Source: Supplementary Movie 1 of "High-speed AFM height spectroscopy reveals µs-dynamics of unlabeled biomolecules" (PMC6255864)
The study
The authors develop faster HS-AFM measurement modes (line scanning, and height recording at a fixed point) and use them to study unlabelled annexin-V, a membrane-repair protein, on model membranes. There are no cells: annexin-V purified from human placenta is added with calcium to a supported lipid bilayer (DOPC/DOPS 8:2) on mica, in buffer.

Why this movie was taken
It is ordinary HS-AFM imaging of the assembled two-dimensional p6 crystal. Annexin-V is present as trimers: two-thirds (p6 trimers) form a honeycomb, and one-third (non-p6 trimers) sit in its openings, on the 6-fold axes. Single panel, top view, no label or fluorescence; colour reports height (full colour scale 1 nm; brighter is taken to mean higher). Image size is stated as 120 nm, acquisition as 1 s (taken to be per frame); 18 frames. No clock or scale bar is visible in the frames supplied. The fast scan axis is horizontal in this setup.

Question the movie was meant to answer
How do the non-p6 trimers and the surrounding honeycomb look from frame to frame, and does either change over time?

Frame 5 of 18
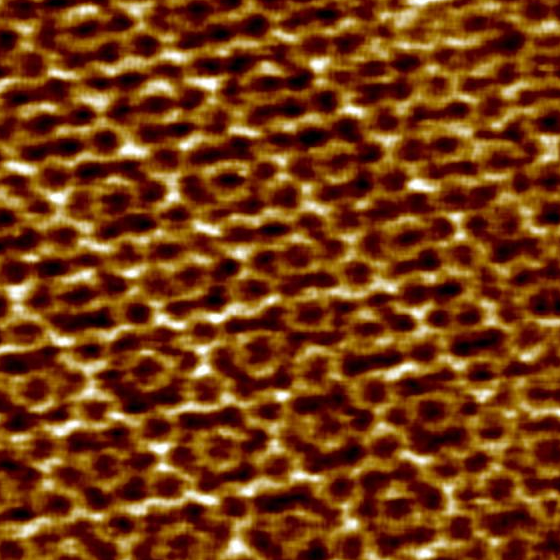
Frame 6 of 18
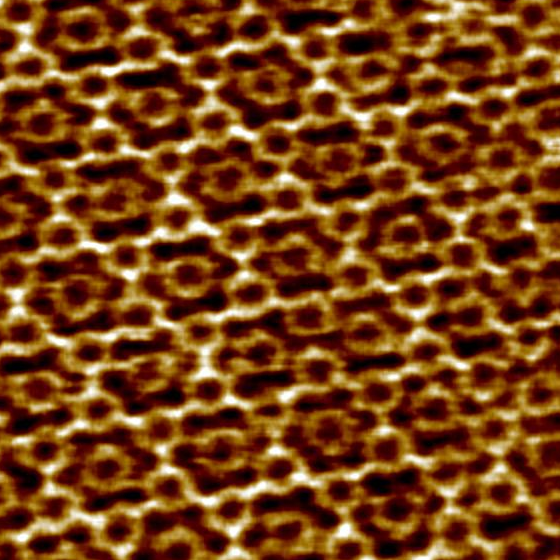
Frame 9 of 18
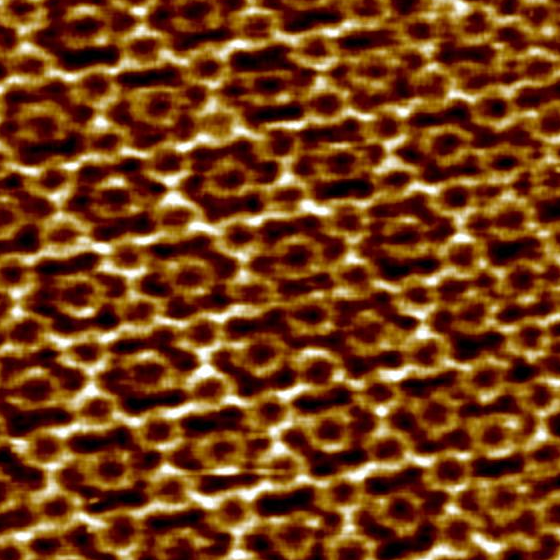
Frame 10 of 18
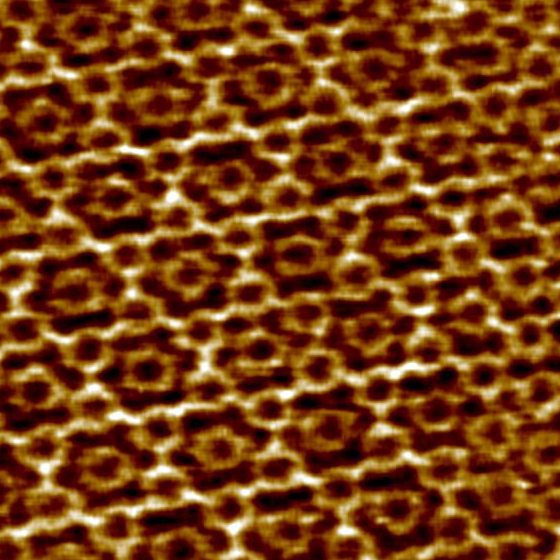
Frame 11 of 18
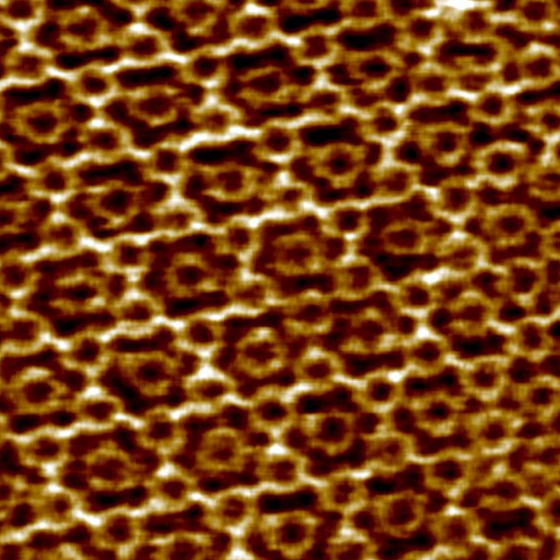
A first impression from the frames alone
A framework trimer uncouples from the honeycomb for about ten scans, then rejoins in its original orientation. Seen: its contact with one neighbour is high in frames 1-4, a gap in frames 5-14, and high again from frame 15 to the end. While apart it is a rounder ring that has lost its three-lobed outline, it stays in its lattice site, and the surrounding honeycomb does not unravel. Established: p6 trimers are held by lateral contacts and calcium-bridged lipid binding. Inference: the trimer turned out of register and back, so p6 and non-p6 may be interchangeable states of one molecule, set by its contacts. A membrane-repair lattice that tolerates a loosened node would be useful, but this is one event.

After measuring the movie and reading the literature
A lattice trimer lets go, then rejoins
In a crystal of the membrane-repair protein annexin-V, one of 42 framework trimers scored lost contact with its three neighbours for about ten one-second scans, sat out of line in its own site, and then became part of the framework again.

What could not be tested comes first. The protein is unlabelled, so the same molecule is not proven; one-second scans do not show the turn; no force series separates spontaneous from tip-driven; and the only other movie is too noisy, recovering 1-56% of planted events. This is one event, in 1 of 42 framework trimers scored in one movie.

Annexin-V builds a honeycomb of trimers, each held by three lateral contacts, with a loosely held trimer in every opening. The source paper calls the honeycomb trimers immobile and uses this movie for the loose ones.

The event itself is real, and broader than the reader said. Subtracting scans before and after from those during leaves three losses of height, all on this trimer's contacts. Steps are -0.81, -0.74 and -0.44, against 0.02 +/- 0.13 in 63 control contacts; the weakest of the three is untidy in several frames. The three-lobe signature falls from about 1 to between -0.06 and 0.28 in all ten scans from 5 to 14, and is 1.36 in scan 15. Among 41 other framework trimers only three single scans fall below 0.5, never two in a row.

While apart, the ring has the height and radius of the loose trimers. It is misoriented: its three-fold amplitude is 7.4, whereas a round ring planted in the same site gives 0.0-1.4. The angle is about 45 degrees against -35 when attached, but depends on the centre chosen, from 36 to 79 degrees, so the size of the turn is not claimed. Nor is it locked more firmly than the loose trimers, several of which are equally steady. Its framework neighbours keep their shape. The final orientation equals the first only modulo the trimer's own 120-degree symmetry.

Cause is open. Release coincides with low-contrast scans and rejoining with feedback streaks across this area. Yet 7 of 7 other framework trimers in those rows stayed in register. Exchange within the one-second gaps is possible, though no scan shows an empty site.

The passages of the paper I read, Figs 1, 4, 5 and 6 and the supplementary text do not report it. The nearest paper opened describes trimers joining and leaving at lattice borders (PMC6957514). New here is an interior site that uncouples while occupied and is restored. Reference 27 of the source was unavailable. Longer movies at several tip forces would decide whether framework and loose are two states of one molecule.

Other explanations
1. Imaging artefact or tip change (about 0.03). Against: 63 control contacts and 41 control trimers in the same frames are normal; the gap persists in high-contrast frames.
2. A real detached state, released or returned by the tip (about 0.5; compatible with the best reading). For: frames 4 and 5 are the lowest and fourth-lowest in contrast; frame 15 has the highest row noise of any frame across this region (6.8 and 7.0; other frames at most 6.4). Against: 7 of 7 other p6 trimers in the same rows stayed in register (0.66-1.00 in frame 15, 0.88-1.20 in frame 16); frames 16 and 18 are low in contrast without an event. Scan direction could not be established, so it is unknown whether the streaks preceded rejoining. No force series exists to test it.
3. Exchange of molecules within the 1 s gaps (about 0.2-0.3). For: unlabelled protein. Against: no empty site in any frame; flanking non-p6 sites stay filled.
4. Height or shape change without misorientation (about 0.07). Against: planted round ring gives 0.0-1.4, measured 7.4.
5. Pre-existing defect or edge (about 0.03). Against: normal before and after.

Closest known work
Nearest opened: PMC6957514 (passages). Same: biochemically identical p6 and non-p6 trimers with different dynamics; A5 trimers associate with and dissociate from lattice borders. Differs: border events with gain or loss of lattice. Left as new: an interior framework site that uncouples while occupied and is restored.
PMC6255864 (source, passages): rotation and weak contacts only for non-p6 trimers; p6 immobile.
PMC13088367 (passages): stochastic, reversible rotation of the central trimer; not framework trimers.
PMC8217563 (passages): non-p6 vacancies and zipper-like boundary defects; no single-trimer time course.
PMC9778525 (passages): N-terminus and crystal form; no such event in what I read.
Not available: the source's reference 27 (Miyagi et al. 2016), searched for in a check. It could contain this, so 'not found' is limited to open papers read in passages.

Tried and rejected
- Site (198, 288): 0.07 in frame 10 only; the crop shows one weakened scan. Not counted.
- Contacts at x 390-430 near the top: early steps beside the disturbed top-right region.
- Slow-scan direction from drift: inconclusive.
- Movie 2 repeat search: low power.
- Pure 60 deg flip (about 25 deg expected): measured 45 deg, but centre-dependent; no exact turn is claimed.
- My earlier comparison of the ten-second stay with the 26-35 ms non-p6 dwell is withdrawn: one is loss of contact, the other time in one orientation, and 1 s frames cannot show whether the detached trimer rocked.

